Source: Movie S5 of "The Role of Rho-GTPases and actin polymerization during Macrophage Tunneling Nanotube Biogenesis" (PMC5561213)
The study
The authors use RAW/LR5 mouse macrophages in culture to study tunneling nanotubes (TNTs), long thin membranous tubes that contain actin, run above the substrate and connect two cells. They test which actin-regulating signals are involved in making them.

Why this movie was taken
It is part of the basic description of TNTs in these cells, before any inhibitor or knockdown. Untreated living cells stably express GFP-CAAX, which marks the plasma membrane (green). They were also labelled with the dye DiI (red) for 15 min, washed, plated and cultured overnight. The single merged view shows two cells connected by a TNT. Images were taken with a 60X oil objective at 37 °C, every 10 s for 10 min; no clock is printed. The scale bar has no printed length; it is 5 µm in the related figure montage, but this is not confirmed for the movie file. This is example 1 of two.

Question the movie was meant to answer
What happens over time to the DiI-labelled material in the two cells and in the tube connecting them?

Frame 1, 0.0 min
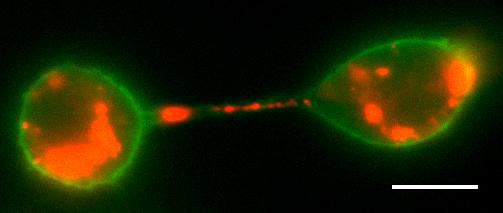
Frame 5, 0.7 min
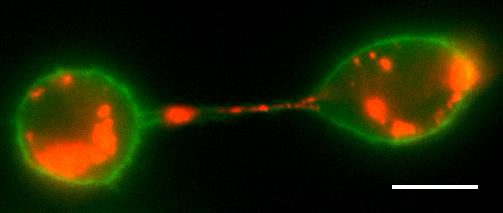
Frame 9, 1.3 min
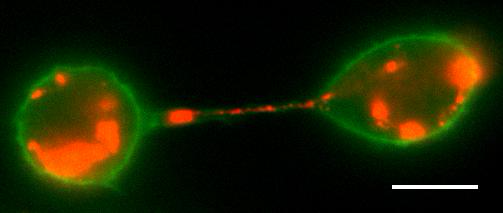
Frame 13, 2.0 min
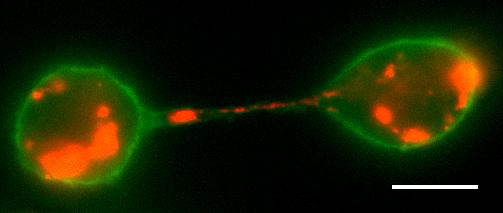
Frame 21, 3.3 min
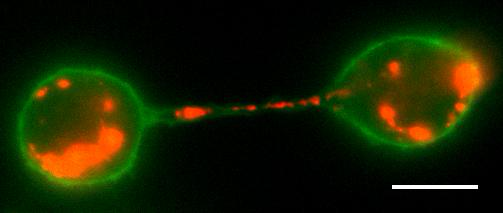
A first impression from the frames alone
The tube may be two overlapping protrusions, with the tapered cell's DiI-loaded one being drawn back. Inference joining several seen facts: the large DiI body looks like a swollen end near the round cell, everything ahead of it moves toward the tapered cell, the gap behind it grows, DiI piles up at the tapered cell's mouth, and a separate GFP-CAAX line runs beside the cargo late on. If the body is the tip of the tapered cell's own protrusion, the net movement is retraction with sliding, not transfer from the round cell. This would reverse the apparent donor. A single tube with lagging cargo remains possible.

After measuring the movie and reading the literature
Tube cargo mostly rides a retreating cell
In this one movie of two connected macrophages, about three quarters of the movement of the dyed material along the tube matches the retreat of one cell's edge, so it shows less cell-to-cell transfer than it seems to; a second movie does not share this, and whether the tube is one channel or two overlapping fingers cannot be told.

Not testable here: who owns the membrane, and what pulls. Both cells carry the same GFP and DiI, so the first reader's two-protrusion idea needs two colours or electron microscopy. The motion can be tested.

In this one cell pair, 3 of 3 tracked cargo features move 47-52 px towards the tapered cell in 10 minutes. That cell loses its point and rounds up, and its mouth retreats 36-39 px the same way under 8 of 8 edge definitions, while the round cell's edge moves 5 px. Retreat therefore equals 70-82% of the cargo's displacement. After detrending, cargo and mouth still share steps for 7 of 8 definitions (r = 0.54-0.88), but not cargo and round cell (0.06-0.14). New tube length appears mainly between round cell and body (34 to 94 px), and no DiI is seen leaving the round cell.

Several results go the other way. The mouth measured above the tube gives weak step correlations (0.20-0.44). In the middle third the body moves 15 px against 4-7 for the mouth. Early material near the mouth outruns it, strands enter the cell, and mouth DiI rises about twofold after a rough bleaching correction. Most of all, in S6 the DiI rod moves about 57 px into a cell whose edge moves 10-19 px. Co-retreat is thus seen in 1 of 2 DiI movies and is not a general account.

Tube structure stays open. Green flanks the body and a late loop stands off the cargo, but these widenings travel with the body, as a bulge in one tube would. No membrane tip was seen in ten sampled frames, and faint green continues to the round cell. In S6 a GFP tube still spans the gap after the rod has gone.

The passages read cite these movies as showing transfer and do not correct for the moving cell; Fig. 2e, the only main figure of this experiment, follows arrowheads that may not stay on one particle (by-eye calibration). The wider claim also rests on flow cytometry. Nearest is cryo-EM of bundled tubes with opposed, extending or retracting tips and vesicles (PMC6341166); closed ends remain debated. What is left as new is one live example measured against the cell edge.

Verdict: shared motion with a retreating cell edge explains most of S5's movement (about 0.75, one pair); mechanical coupling is inferred; two overlapping protrusions are possible (about 0.25) and undecided.

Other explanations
(1) Two overlapping protrusions, the tapered cell's being withdrawn (about 0.25). For: shared motion with the mouth, DiI-free gap behind, loop beside the cargo. Against: no membrane tip seen in 0 of 10 sampled frames; green flanks the body on both sides and continues to the round-cell stem; in S6 a GFP tube still spans the gap after the rod has gone. Test needed, not possible here: membrane ownership.
(2) Single tube with a cargo-filled bulge dragged with the tapered end (about 0.5). For: wide green travels with the body, faint green both sides. Against: the loop at frames 55-58 stands off the cargo; the body outruns the mouth in frames 21-41.
(3) Transport relative to the tube from round to tapered cell, as captioned, as the main cause (about 0.2; likely as a minor part). For: 10-15 px net gain, mid-movie gain of the body, fast early material, strands entering, and S6, where the cargo moves 3-6 times further than the edge. Against: shared displacement and steps in S5; no DiI seen leaving the round cell (dark gap throughout).
(4) Stage drift or bleaching (<0.03): the round cell edge moved -5 px and is uncorrelated; bleaching does not move peaks.

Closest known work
Nearest opened: PMC6341166 (passages). Cryo-EM of neuronal TNTs: one light-microscopy tube is often a bundle of individual tubes with tips from opposite cells 'extending or retracting', some holding vesicles that bulge the membrane; a closed, invaginated tip is also shown. Same: antiparallel, possibly retracting, cargo-bearing tubes. Differs: neuronal cells, fixed or frozen images. Left as new: one live macrophage example in which cargo movement is measured against the receiving cell's own edge.
PMC13232226 (passages): thin actin TNTs closed or unresolved, thicker ones open. Same topology question, no such motion in the passages read.
PMC13105407 (passages): review; closed-ended TNTs, bundles and retraction forces; cites Chang et al. 2022 on close-ended TNTs (not opened).
PMC5561213 (source): intertwining protrusions.
PMC6334941 (abstract only): theory of solid bodies moving along membrane tubes.
Six searches plus one gave no paper, by title and abstract, that subtracts cell retreat from apparent TNT transport; not exhaustive.

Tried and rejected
First kymograph and profiles used wrong tube rows; discarded, refitted in a check. Green-peak counts: mostly one peak, two only in patches near body, late loop and mouth; not evidence for two strands elsewhere. In-cell green rises with red from about 77 to 90-103, so green on top of the body could be bleed-through or organelle membrane and was not used; free red debris in S6 has almost no green. S6 cells' GFP levels (108 versus 124) are too close to assign tube membrane. Front-bead tracks from x = 268-290 merged on to bead 3: no front-bead track is claimed. The S6 rod tracker in a check jumped to the image edge and its +37 px and r = 0.13 are not used; a check values are.

